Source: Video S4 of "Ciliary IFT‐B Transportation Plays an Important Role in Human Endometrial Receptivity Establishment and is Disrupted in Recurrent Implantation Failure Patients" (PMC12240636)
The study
The authors grow organoids from endometrial biopsies of fertile women and of patients with recurrent implantation failure, treat them with steroid hormones to imitate the secretory phase of the menstrual cycle, and examine the cilia, transport within cilia and mitochondria of the epithelial cells.

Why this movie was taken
It is part of the live imaging of mitochondria in hormone-treated organoids. The text links it to organoids given combined hormones (oestradiol, progesterone and cAMP) for 5 days; the donor is not stated for this file but is presumably a control. Hoechst marks nuclei (blue), SiR-Tubulin marks tubulin and is used to follow cilia (red), and MitoTracker marks mitochondria (green). Spinning disk confocal super-resolution microscope. The white box is shown enlarged at lower left. Scale bars: 20 µm full view, 2 µm inset. The caption gives one image every 30 s over 10 min, but the file has more frames than that implies, so the time per frame is uncertain.

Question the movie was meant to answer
Where are the mitochondria in these epithelial cells relative to the tubulin-labelled structures, and does their arrangement change over time?

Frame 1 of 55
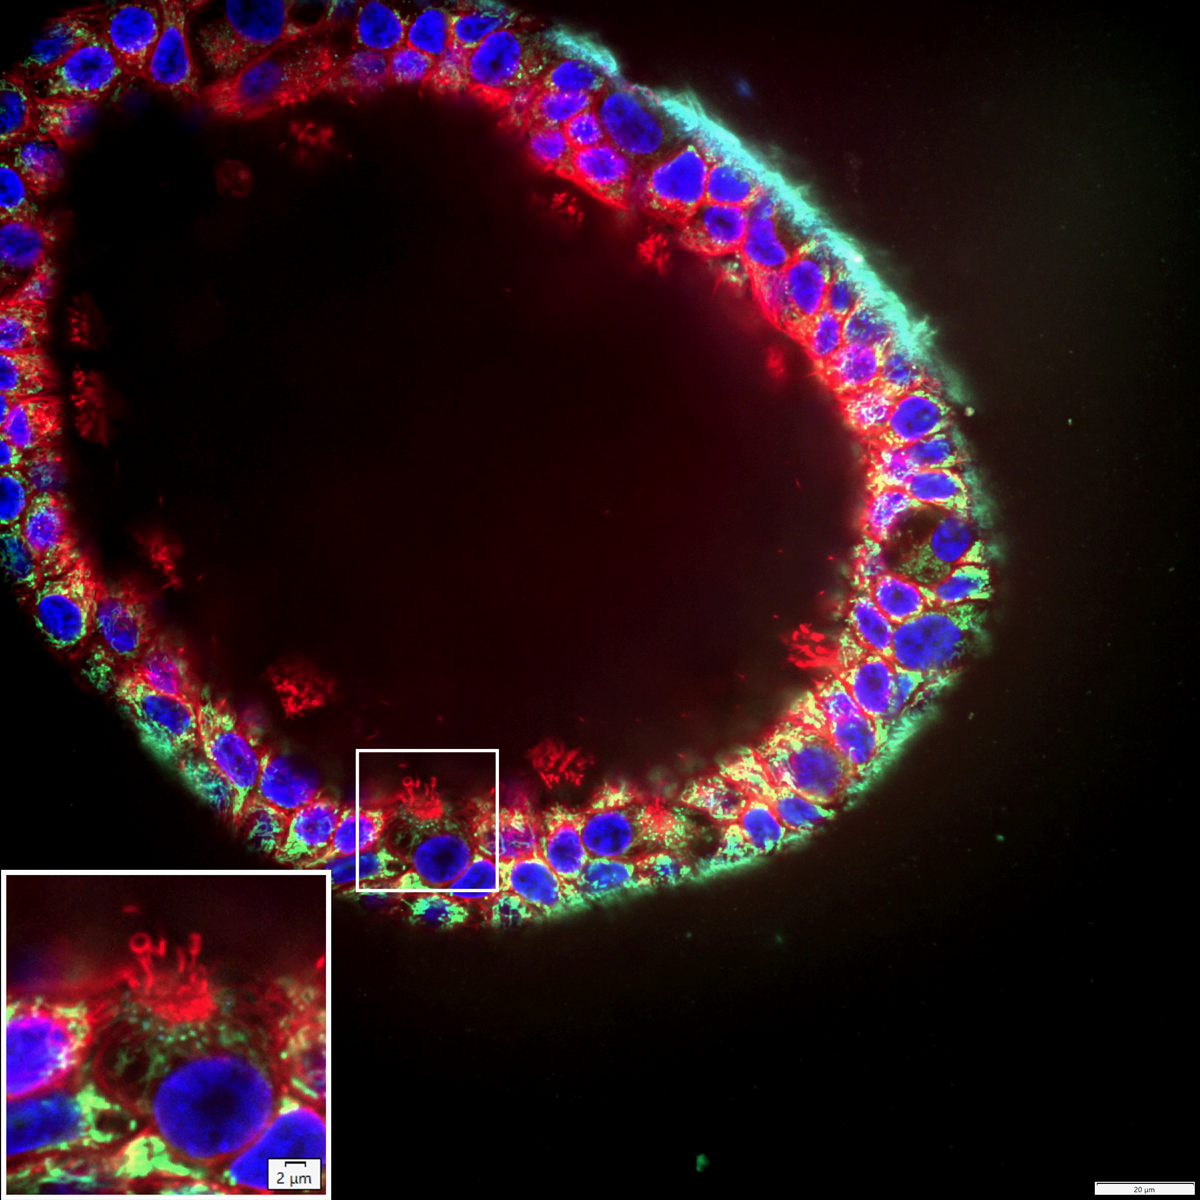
The organoid is a hollow cyst of endometrial epithelium with its apical surfaces facing the lumen and its basal side facing the surrounding matrix. Oestradiol, progesterone and cAMP push this epithelium toward a secretory-phase mix of secretory and multiciliated cells. In motile cilia generally, axonemal dyneins burn ATP to bend the microtubule doublets. In airway ciliated cells, small mitochondria cluster just beneath the apical membrane and supply that ATP (PMC10927548). The movie asks whether mitochondria hold such a position here, and whether it changes.

At the start, SiR-Tubulin outlines most cells and marks scattered ciliary tufts projecting into the lumen; tufts that look detached probably belong to cells curving out of the optical plane. The enlarged multiciliated cell carries several distinct cilia, some with looped ends, above a dense apical tubulin band that probably contains the ciliary bases. Its MitoTracker-labelled mitochondria are small, fairly dim puncta and short threads, concentrated in the roughly 3.5 µm between that band and the nucleus. Several of the round puncta also give Hoechst-channel signal, so some could be other organelles such as lysosomes. Other threads lie around and across a dark, vacuole-like space; a thread crossing it in the same plane suggests it may be tubulin-poor cytoplasm rather than one empty vacuole. Neighbouring cells without visible tufts hold brighter, more tangled mitochondria around their nuclei and basally. Dimness could reflect lower membrane potential, less mitochondrial mass or uneven dye uptake. One frame cannot show whether the cilia beat or the mitochondria move.

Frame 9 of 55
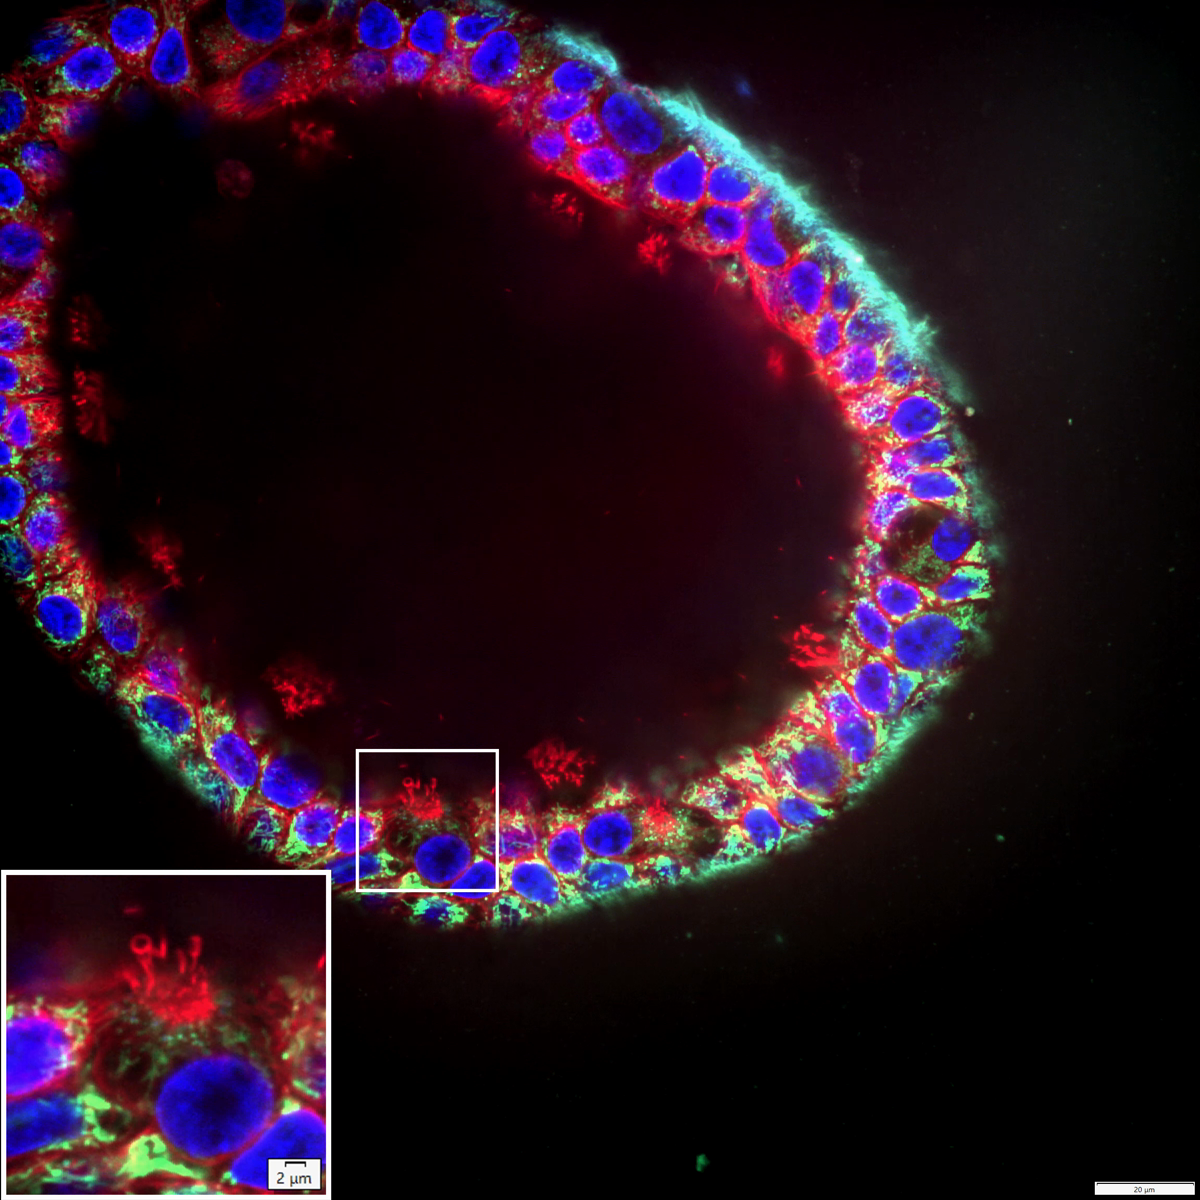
The multiciliated cell keeps its overall layout: its mitochondria stay in the zone between the apical tubulin band and the nucleus and around the vacuole-like space, with no net shift toward or away from the cilia. Within that zone the round puncta below the band regroup and short threads change outline, which would fit short, local movements along microtubules, but small focus changes could look the same. Their MitoTracker signal is a little weaker, yet comparable signal in the rest of the epithelium and the tubulin haze fade too, so bleaching is likelier than falling membrane potential. In the neighbouring cells, the bright arch of mitochondria beneath the nucleus keeps its shape and its central gap. The tangle beside it loses a bright punctum that closed the far side of its ring, where a dimmer thread now curves; that mitochondrion moved away, bent or left the optical plane.

The cilia hold nearly the same poses, including the looped end. Motile cilia typically beat several times a second, so sustained beating should blur them or change their poses between images. These are therefore probably still or nearly so. Immaturity, imaging conditions or SiR-Tubulin, a taxane-based probe that can stabilise microtubules, could contribute; the movie cannot separate these.

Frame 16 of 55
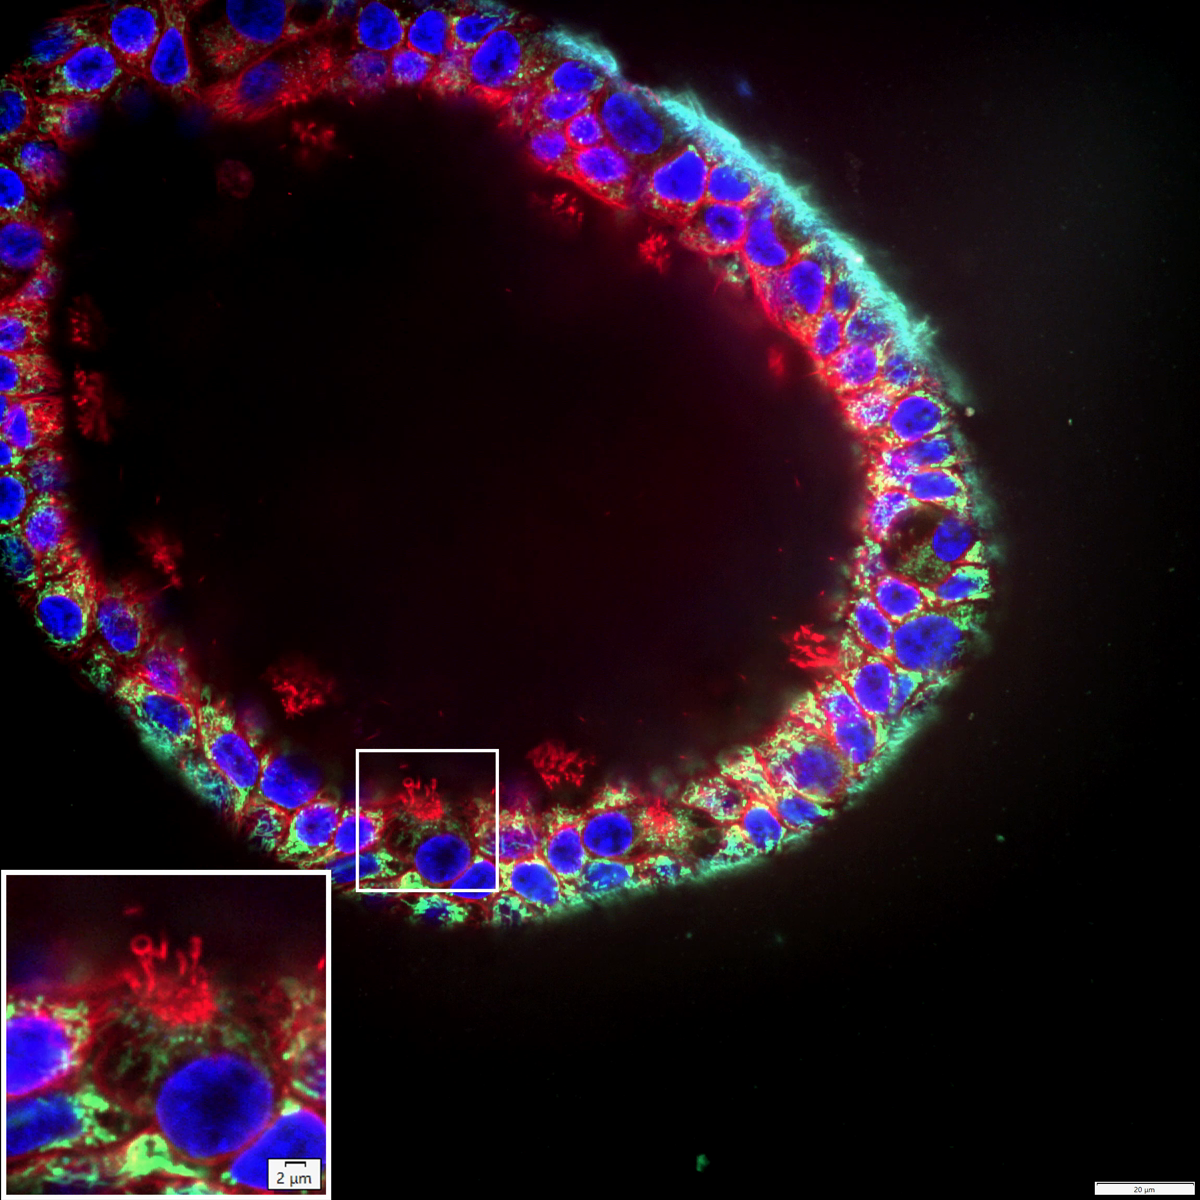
The multiciliated cell still holds its mitochondria in the cytoplasm between the ciliary base and the nucleus. Individual short threads and puncta there and around the vacuole-like space change position and outline, with several bright puncta now in a row below the apical tubulin band, yet the group as a whole neither moves up into the band nor withdraws from it. Such local shuffling without net transport would fit short motor-driven runs balanced by tethering, though slight focus drift could contribute.

The bright mitochondria in the cells below and beside it also change, but modestly. The arch beneath the nucleus keeps its form while its central gap becomes a little wider, and the neighbouring tangle loosens into a more beaded chain. Bending or sliding could produce either change; fission or fusion is also possible, and the images cannot tell them apart.

The cilia, including the looped one, keep their poses, so the mitochondria are rearranging beneath cilia that still show no sign of beating.

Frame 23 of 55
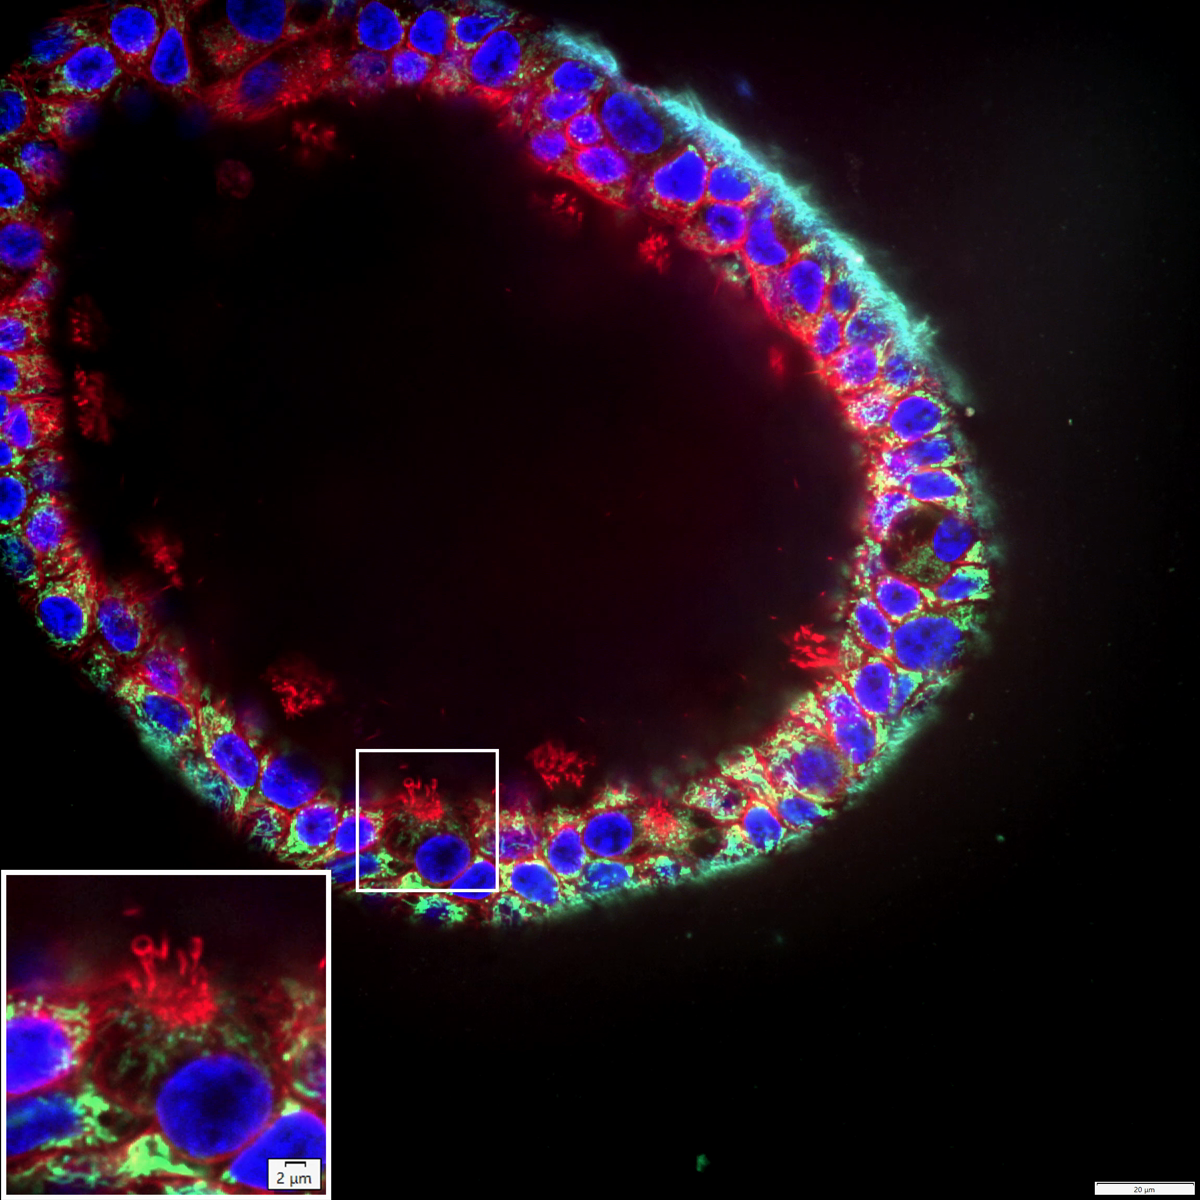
The multiciliated cell keeps its mitochondria below the ciliary base while continuing to rearrange them locally. The puncta under the apical tubulin band regroup, and short threads beside and over the nucleus change outline. Strands running from nucleus toward apex flank the nucleus as they did at the start, so the cell shows no new alignment; individual filaments are not resolved well enough to show contact between mitochondria and microtubules. None visibly enters the cilia, and the group makes no net move toward them.

In the cell beneath the nucleus, the bright mitochondrial arch keeps its central gap, and the roof over that gap thins. The neighbouring tangle also changes outline, its connecting strands becoming more beaded. Bending or sliding of clustered mitochondria could do this, as could a small movement through the optical plane.

The cilia and nuclei hold their positions, which argues against a large focus shift, and the looped cilium still gives no sign of beating.

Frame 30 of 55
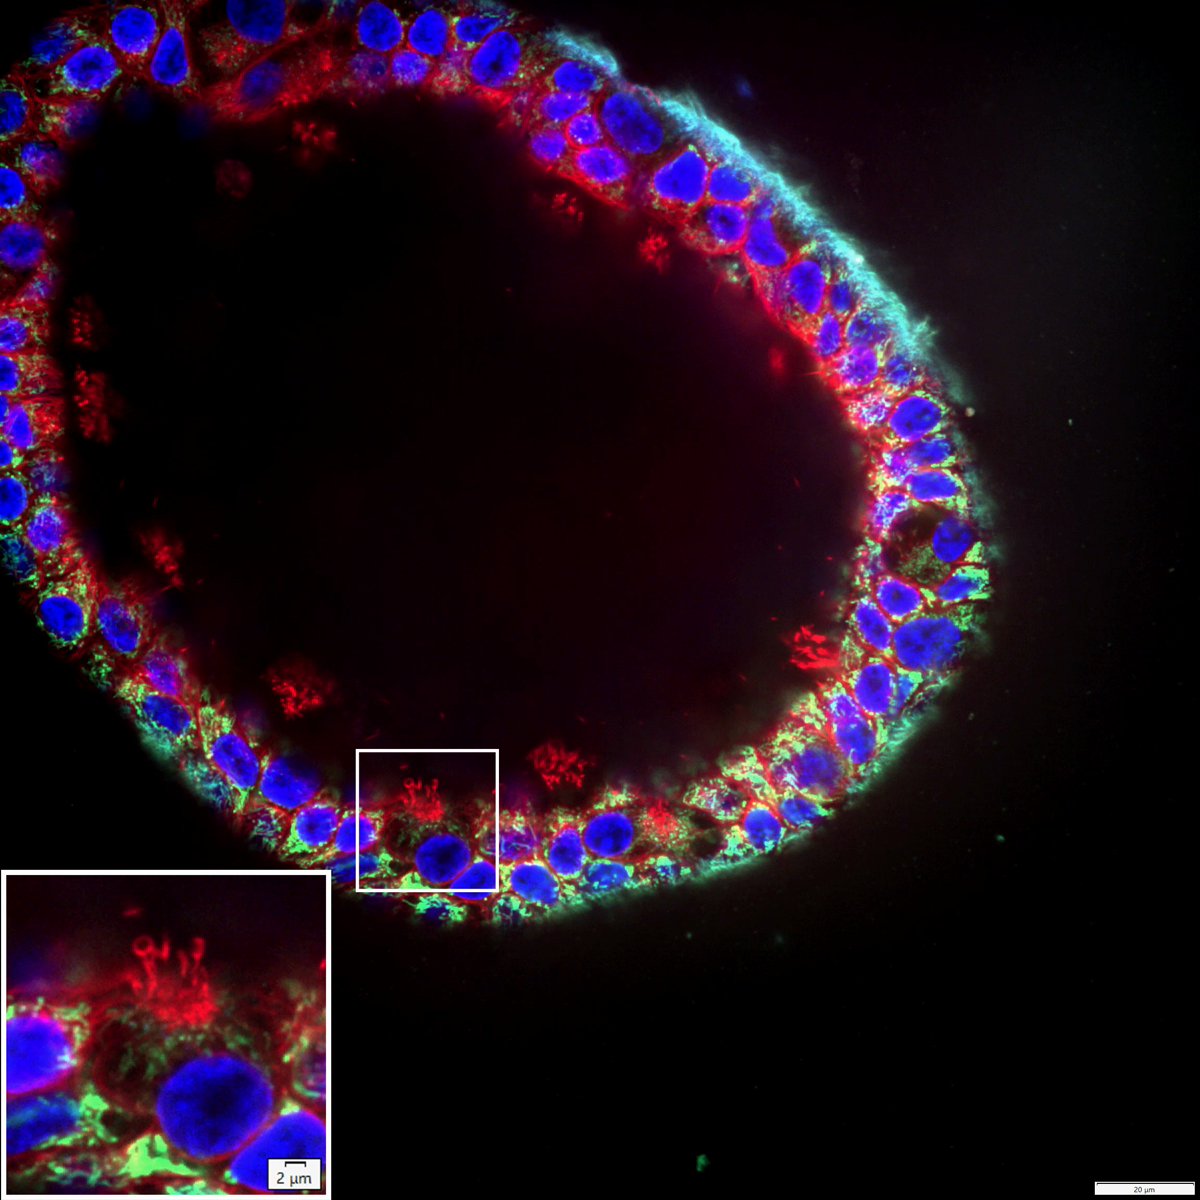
The multiciliated cell keeps its mitochondria where they were, below the apical tubulin band and around the vacuole-like space, while the outlines of individual threads and puncta shift. The zone itself persists while its members shuffle, which suggests the cell confines these mitochondria, perhaps by tethering or crowding, without fixing each one.

In the cell beneath the nucleus, the gap in the bright mitochondrial arch opens through its roof, leaving two arms joined at their base. This could be separation, bending or a mitochondrion leaving the optical plane; one plane cannot show whether any membrane divided. In the flatter neighbouring cell, the tangle now curves around a small dark gap crossed by a diagonal strand. The stronger signal in these cells makes their movement easier to see, but the dim mitochondria of the ciliated cell change their pattern at least as much.

The cilia keep their poses, looped tip included, so this mitochondrial movement still has no visible ciliary counterpart.

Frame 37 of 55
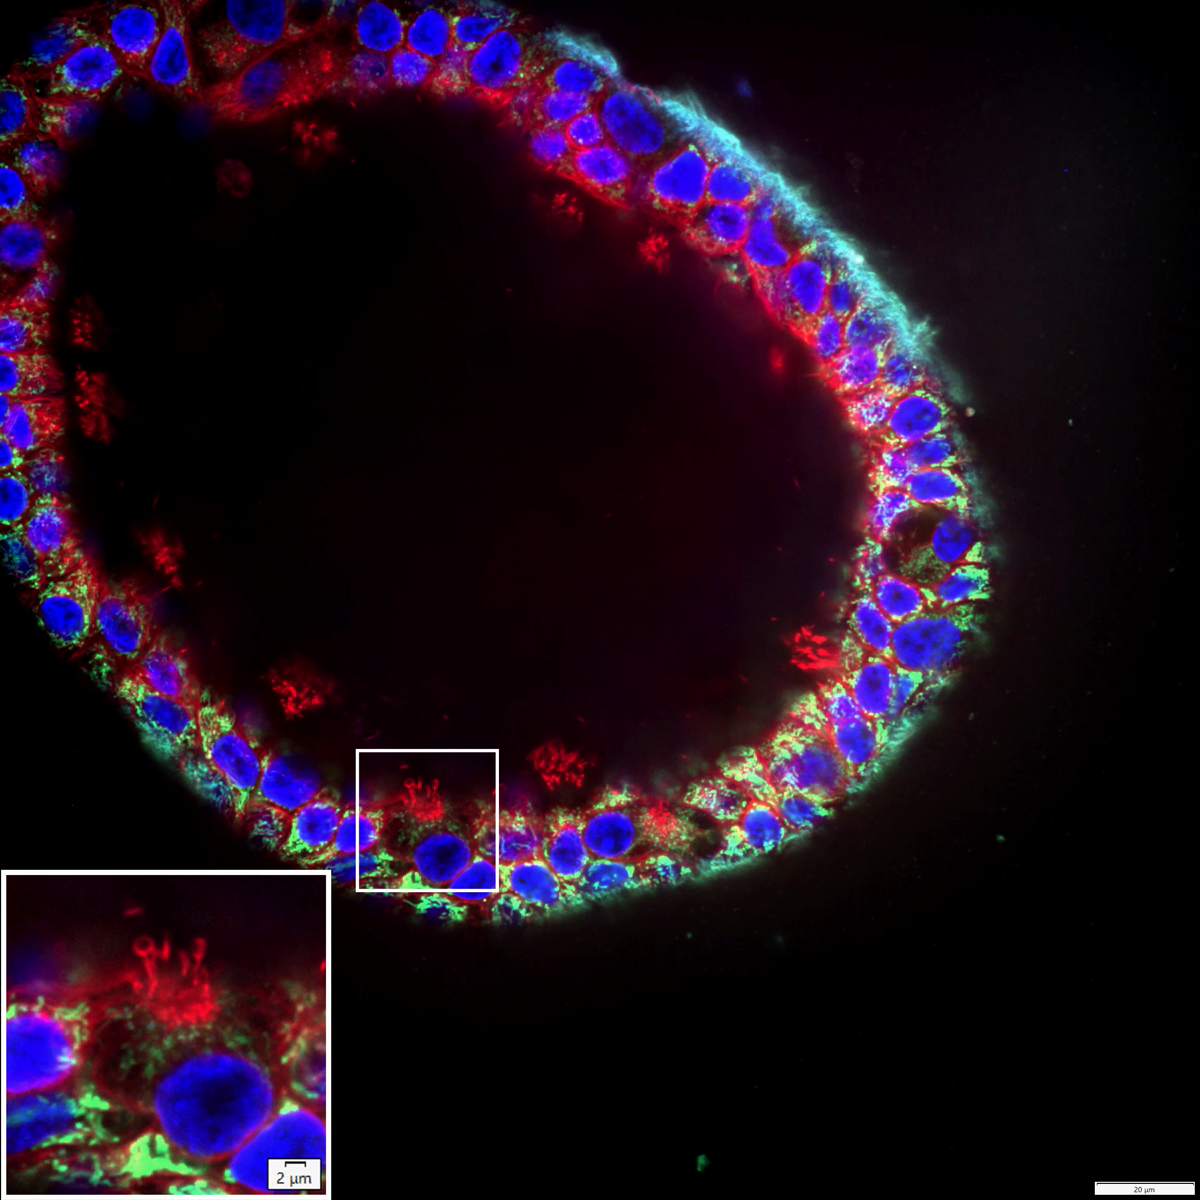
The multiciliated cell still confines its mitochondria between the apical tubulin band and the nucleus, while its short threads and puncta keep changing outline. Strands still flank the nucleus and puncta still lie below the band, so the pattern turns over without a lasting change in alignment. None advances among the cilia, so any energetic coupling here would have to work across a short cytoplasmic distance, probably by diffusion of ATP or by phosphotransfer; the movie measures neither.

In the flatter neighbouring cell, the bright mitochondrial tangle no longer curves around its small gap but opens into several separate strands and puncta, some of them dimmer. In the cell beneath the nucleus, the two arms of the bright mass stay separated by a narrow slit and joined at the base, with a more lobed edge. Bending and sliding of a network would fit, though fission or threads leaving the optical plane could also make it look broken up.

The looped and straight cilia keep their poses apart from a slow sideways lean of under half a micrometre since the start, and the nuclei barely move, so the remodelling remains largely local to the mitochondria.

